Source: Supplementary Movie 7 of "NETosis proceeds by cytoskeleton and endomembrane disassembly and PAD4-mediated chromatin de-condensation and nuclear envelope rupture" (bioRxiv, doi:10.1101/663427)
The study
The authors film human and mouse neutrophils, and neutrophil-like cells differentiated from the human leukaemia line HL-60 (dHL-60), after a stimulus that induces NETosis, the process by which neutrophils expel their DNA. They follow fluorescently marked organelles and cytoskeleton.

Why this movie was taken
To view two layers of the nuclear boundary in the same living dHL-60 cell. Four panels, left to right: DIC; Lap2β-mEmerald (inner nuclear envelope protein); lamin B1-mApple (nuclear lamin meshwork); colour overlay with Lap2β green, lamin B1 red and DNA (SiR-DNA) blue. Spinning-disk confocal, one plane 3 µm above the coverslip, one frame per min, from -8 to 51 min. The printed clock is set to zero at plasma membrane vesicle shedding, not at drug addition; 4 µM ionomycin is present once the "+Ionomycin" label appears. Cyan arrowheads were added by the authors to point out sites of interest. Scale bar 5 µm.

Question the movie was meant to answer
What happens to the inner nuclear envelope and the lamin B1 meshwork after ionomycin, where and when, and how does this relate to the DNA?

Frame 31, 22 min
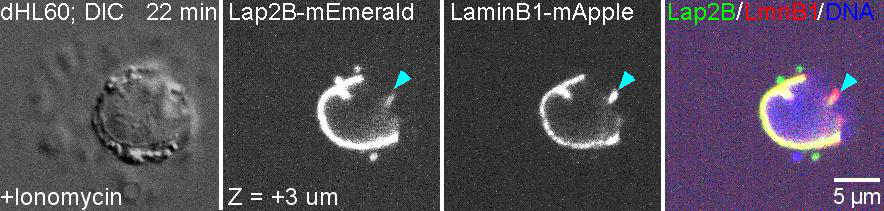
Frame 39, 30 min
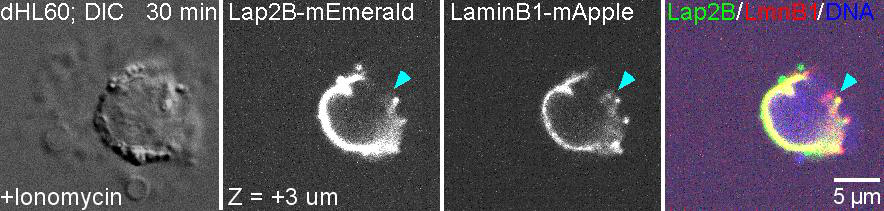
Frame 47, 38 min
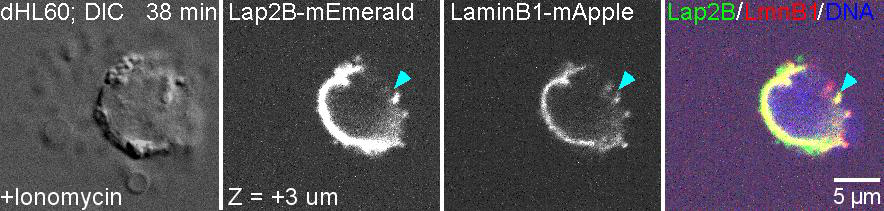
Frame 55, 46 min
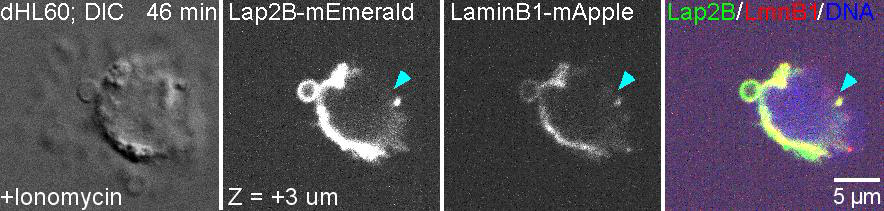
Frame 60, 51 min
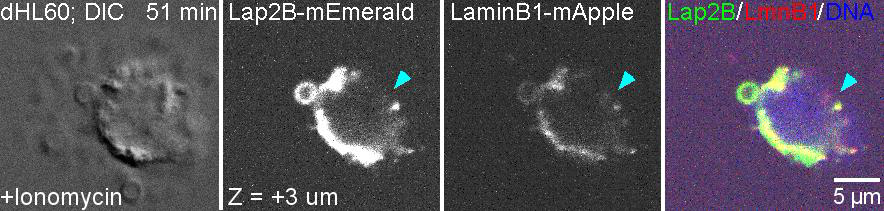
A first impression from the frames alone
A Lap2β ring with faint lamin B1 appears outside the cell outline more than 20 min after rupture. Seen: Lap2β haze at 40 min becomes a stable ring about 2.4 µm wide by 43-44 min, still touching the wall at 51 min. It has weak lamin B1 and no clear DNA, and in DIC it lies outside the main cell outline. A nearby DIC vesicle carries no Lap2β. Inference: it may be a nuclear envelope bleb emptied of chromatin that protrudes through a failing cell surface, meaning envelope-derived vesicles could leave the cell separately from DNA. An ER vesicle rising into focus is the main alternative, and weak lamin B1 signal could include bleed-through or blur.

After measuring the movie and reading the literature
A late, DNA-free nuclear membrane bubble during NETosis
In one dying neutrophil-like cell, about 23 minutes after the nucleus tore open, a 2 µm bubble carrying nuclear-envelope protein, probably a little lamin and no detectable DNA appeared beside the far wall, where the lamina then disappeared.

One ring in one cell; no z-stack, ER, pore or plasma membrane marker, and no single-label control exists for it here. Those limits come first, because they decide origin and location.

The sighting itself holds. The nucleus opens at the upper right at clock 17 min. On the far side a Lap2β haze appears at 39-40 min, and by 43 min it is a hollow ring that touches the wall in all nine remaining frames. It is 2.3-2.6 µm across and almost full-sized when first resolved, so it may have moved into focus instead of growing in view. DIC shows a matching circle beyond the dark cell edge. A nearby DIC vesicle with clean background has neither protein.

Its lumen has no detectable DNA: 2.0 grey levels against 1.2 at the same place beforehand, and about 60 in the nucleus. Its lamin signal exceeds that of earlier Lap2β-positive pixels outside the nucleus at the same Lap2β brightness, but the excess shrinks from 3.3-fold to 1.8-fold as brightness rises. Some real lamin B1 is likely; its amount is not known.

The wall beside the ring changes too. With the ring masked, radially summed lamin B1 falls by 78% and 47% in two sectors beside the ring from 38 to 51 min, and by about 1% or not at all in two sectors lower on the wall, which argues against bleaching. The timing corrects my first analysis: the larger fall comes at 45-46 min, after the ring is already clear; only the smaller sector starts falling with the haze. Lamina failure as the cause of the ring is therefore not shown. Lap2β there thins last, but it is clipped, so the order of the layers is open.

I favour nuclear-envelope-derived membrane (about 0.6) over an ER vesicle that picked up both proteins (0.25); Movie 4 shows lamin B1 spreading outside a ruptured nucleus. 'Emptied of chromatin' and 'left the cell' are untested. The only other post-rupture Lap2β cell opened, in Movie 6, has no ring.

The paper does not report the ring; Fig 2I ends at 31 min, and its remark on NE-derived vesicles concerns DNA release before rupture. Envelope vesicles in NETosis are known: PMC11384698 cites budding by TEM and LBR-positive vesicles. What is left is one live, two-marker example with local lamina loss. Next: z-stacks with ER, pore and plasma membrane markers, FRAP, and counts over many cells filmed past 40 min.

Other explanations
1) ER-derived vesicle that acquired Lap2β and some lamin B1 after rupture (0.25): for, reported ER vesiculation, exterior Lap2β dots, lamin B1 spreading outside the nucleus in Movie 4; against, lasting wall contact and strong Lap2β. Not separable without an ER or pore marker.
2) Plasma membrane bleb or microvesicle that took up Lap2β membrane (0.12): for, similar DIC look and size; against, the clean neighbouring DIC vesicle is unlabelled and shedding was about 40 min earlier.
3) Optical or display artefact (0.03): against, nine consecutive frames, Lap2β, lamin and DIC panels, zero panel shift.
Separately, the lamin component could still be partly bleed-through.

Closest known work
Nearest opened: PMC11384698 (passages). Its discussion says envelope budding during NET formation was seen by TEM and LBR was found in nuclear membrane vesicles of PMA-stimulated neutrophils (its ref 1, not opened). Same: inner-envelope protein on vesicles in NETosis. Left as new: one live onset after rupture, two layers at once, next to local lamina loss.
PMC12592133 (passages): inner-membrane buds in macrophages carry chromatin into the perinuclear space; here no detectable DNA.
PMC9813678 (passages): nothing matching.
Not opened, search openings only: PMC11888350 (nuclear blebs with low DNA, variable lamin B), PMC8928808 (lamin-B dilution at high curvature).

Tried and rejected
My first wall measurement did not mask the ring, which overlapped the sector search, and made lamin loss look simultaneous with the haze; the masked rerun shows the main loss later, so I withdraw that timing. Apparent lumen DNA of up to 12 is not above control in a check. DNA at the ring base rejected: moving wall, compressed overlay. Lap2β peak kinetics rejected: clipped. The 'punctum' at (189,69) is lettering. Scripts in checks stopped part-way and were rerun.

